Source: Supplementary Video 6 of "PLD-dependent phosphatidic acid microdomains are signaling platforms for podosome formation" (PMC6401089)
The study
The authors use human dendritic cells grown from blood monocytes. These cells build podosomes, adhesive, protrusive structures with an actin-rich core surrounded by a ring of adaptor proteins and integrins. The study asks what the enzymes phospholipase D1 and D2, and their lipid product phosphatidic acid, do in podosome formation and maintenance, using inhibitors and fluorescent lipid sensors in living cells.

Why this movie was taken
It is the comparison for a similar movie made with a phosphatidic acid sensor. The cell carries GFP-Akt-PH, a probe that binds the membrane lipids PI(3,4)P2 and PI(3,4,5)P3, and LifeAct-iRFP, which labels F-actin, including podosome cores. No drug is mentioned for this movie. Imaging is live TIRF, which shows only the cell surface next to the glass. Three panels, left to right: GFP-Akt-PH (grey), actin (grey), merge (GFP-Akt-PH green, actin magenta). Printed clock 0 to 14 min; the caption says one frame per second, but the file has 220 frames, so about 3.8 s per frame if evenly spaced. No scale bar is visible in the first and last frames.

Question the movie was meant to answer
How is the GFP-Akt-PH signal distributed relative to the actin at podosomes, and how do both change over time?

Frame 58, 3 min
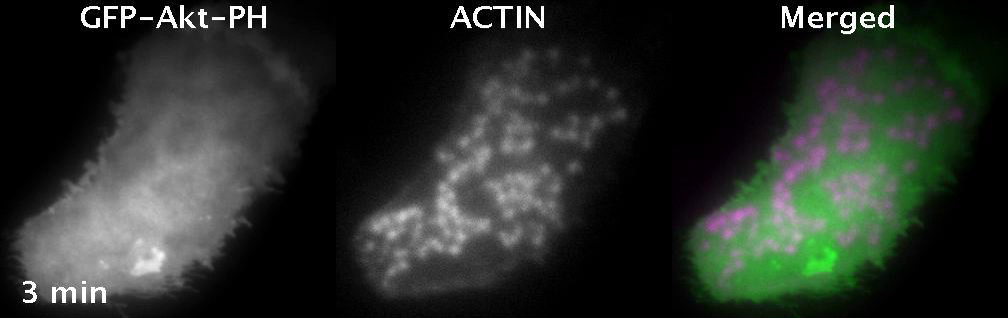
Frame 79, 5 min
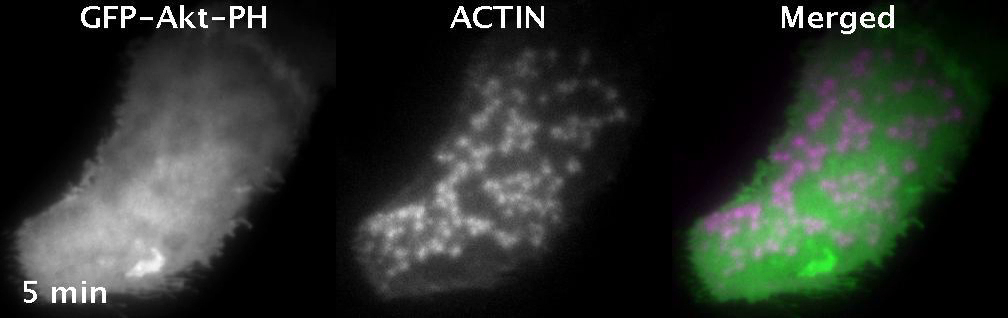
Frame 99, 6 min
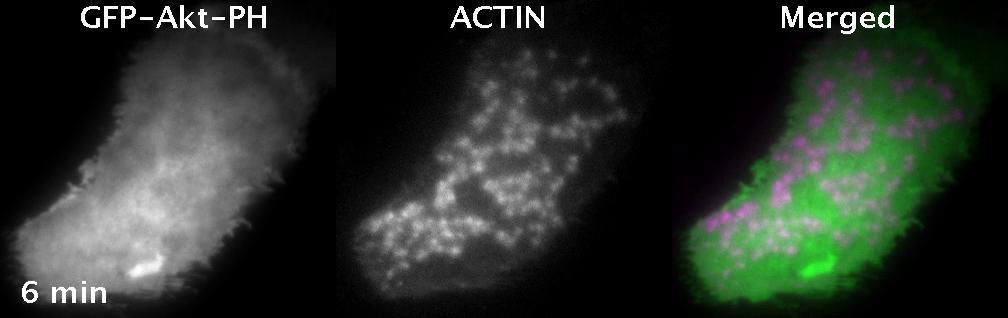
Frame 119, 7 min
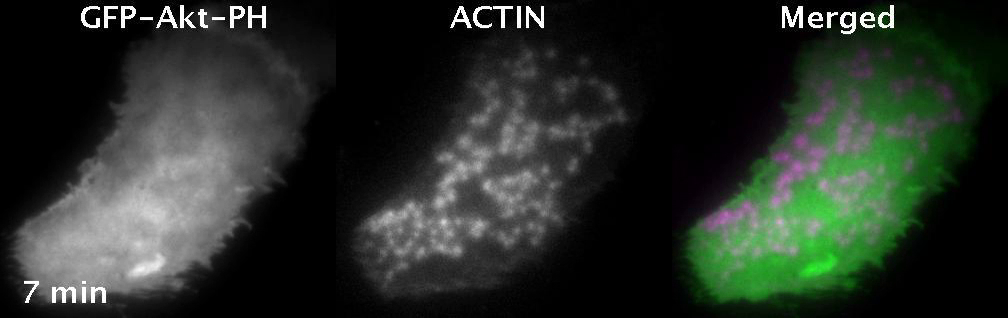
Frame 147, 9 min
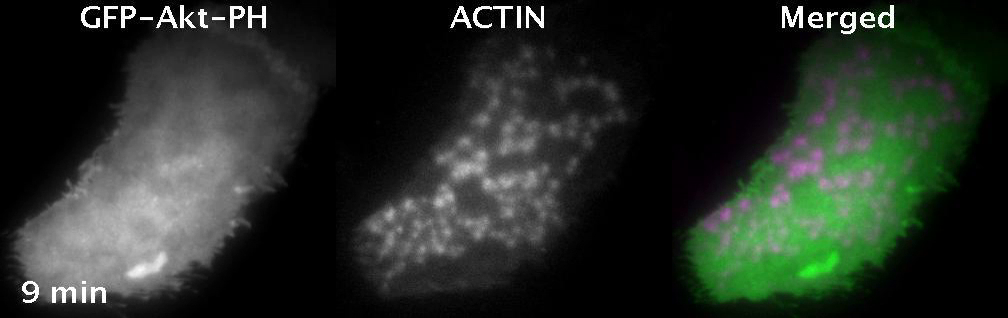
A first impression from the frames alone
The densest actin seems to shift along the podosome chain from its base to its head over about 6 min. Seen: the brightest, most crowded stretch is at the chain's base at about 3-4 min, in a compact group beside the gap at about 6 min, along the diagonal at about 8 min, and at the head of the gap by 9 min, when the chain parts into two groups. Established: podosomes are coupled by actomyosin, and correlated actin fluctuations between neighbours are known in dendritic cells. Inference: this could be a slow wave of net core growth, or physical transport of cores along the chain, on a scale of minutes. Ordinary independent turnover could also give such a sequence by chance, and there is only one pass.

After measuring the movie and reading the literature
Actin dots brighten in order, probably by chance
In one dendritic cell, actin-rich adhesion dots along a curved chain brightened one after another over about six minutes while staying in place, but one such pass is what neighbour-linked, directionless flickering would give somewhere in a cell of this size.

The test that decides this came out against a directed wave. Simulated fields with this movie's own spatial and temporal correlations, but no direction, contained a band at least as strong as the chain's in 43 of 47 cases once the choice of curve was allowed for, and in 47 of 47 when scaled to local variance.

The sight itself is real. On a kymograph corrected for bleaching, the densest actin sits at the chain's base at frames 41-57, in the mid-chain group at 69-119 and at the head at 126-147. Nine successive bins peak nearly in order (rho 0.94-0.95), and this survives changes of curve width and position (rho 0.81-0.97). The chain then opens: two cores at frame 141, none from 153, in its upper-middle stretch. Drift, repeated frames and saturation do not explain it, and the GFP probe has no matching band. But the order amounts to about four groups, once; the head was already bright at frame 20, and the mid-chain group never goes dark.

Cores do not travel. Over eight tracker settings, 0 of 14-18 tracks moved 5 px headward, and mean drift was -0.012 to 0.001 px per frame, against 0.6-1 for the band. A looser tracker had found two of 19 moving 7-9 px. The reader's transport reading is therefore unlikely.

Fully independent turnover is also unlikely: time-shuffled core-sized blocks matched the band in only 0.1-0.4% of trials. Close podosomes therefore rise and fall together. For a curve fixed beforehand, a directionless field gives P = 0.006, or 0.067 scaled, but this curve was picked by eye. My best reading is stationary, neighbour-coupled turnover that happened to run in order; a directed wave keeps about 20%.

The other movies agree with coupling: bands exceed independent turnover in 3 of 3, though Video 8's window touches drug onset, leaving two clean. Evidence for direction is inconsistent there.

The source paper uses this cell for static probe distribution: Fig. 6, Fig. S7. Coupled neighbours and travelling actin patterns in dendritic-cell podosome clusters are already published (PMC5062568) and modelled (PMC10202956). Nothing established here is new. Cause is untested: no inhibitor, second pass or second Akt-PH cell is available.

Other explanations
1. Directed slow growth wave along the chain (about 20%). For: sloped band and ordered peaks, fixed-curve P about 0.006. Against: 43 of 47 directionless fields contain an equal or stronger band; one pass; the head was bright beforehand and the mid-chain stays bright.
2. Fully independent core turnover (about 3%). Against: block shuffles.
3. Physical transport of cores along the chain (about 3%). Against: mean drift -0.012 to 0.001 px/frame and 0 of 14-18 tracks moving 5 px or more headward, over eight tracker settings. For: a looser first tracker gave 2 of 19 tracks moving 7-9 px headward, not reproduced in a check. Transfer of actin between cores cannot be tested with LifeAct intensity.
4. Focus, membrane height, bleaching or display (about 4%). Against: checks (GFP has no band on the same line, -0.006). Left open: actin and GFP kymographs are anticorrelated (r = -0.39), in line with the lower GFP-Akt-PH at cores in Fig. 6g, so local height change is not fully excluded.

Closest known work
Nearest: PMC5062568 (opened). Same: human dendritic cells with LifeAct; neighbouring but not distant podosomes share intensity fluctuations; kymographs show travelling wave-like movements; flow vectors correlate to 8 um and up to 15 min and change direction; cluster displacement by formation and dissolution without individual podosomes moving that way; weaker patterns after blebbistatin or cytochalasin D. Differs: confocal at 15 s/frame, whole clusters, not one chain.
PMC10202956 (opened). Same: wave-like coordination of core oscillations, period 5-8 min, length scale about 3 um, model with actin diffusion and myosin. Differs: 3 um/400 s gives about 0.45 um/min (my arithmetic), against a loosely fixed 1.0-1.6 here.
Left as new: nothing established, only one chain beside a gap.
PMC9189428 and PMC7140849: abstracts only, in search results.

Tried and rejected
Changed after the second check: my first version favoured coupled sequential growth with a possible direction; the selection-corrected null (43 of 47) moved me to undirected coupled turnover. The earlier speed of 1.6 um/min and 'three times faster' were dropped because 1 px/frame was the slow edge of that scan.
Same-shape curves in the same cell: 7 of 1500 matched the band in either direction, 0 of 901 further than 40 px in the same window; descriptive only, since the curves overlap and the chain was preselected. Over all windows this movie's strongest curve (0.112) beats the chain (0.093).
Positive control: injected 20% and 40% bands exceeded the single-curve 95% null level in 98% and 100% of cases; this does not give power for the selection-corrected test.
Phase-correlation shifts were zero everywhere and discarded. Core counts per segment (0-4) are too small to separate growth from recruitment.
Tests that cannot be run here: myosin inhibition, a second pass, a second cell with Akt-PH.

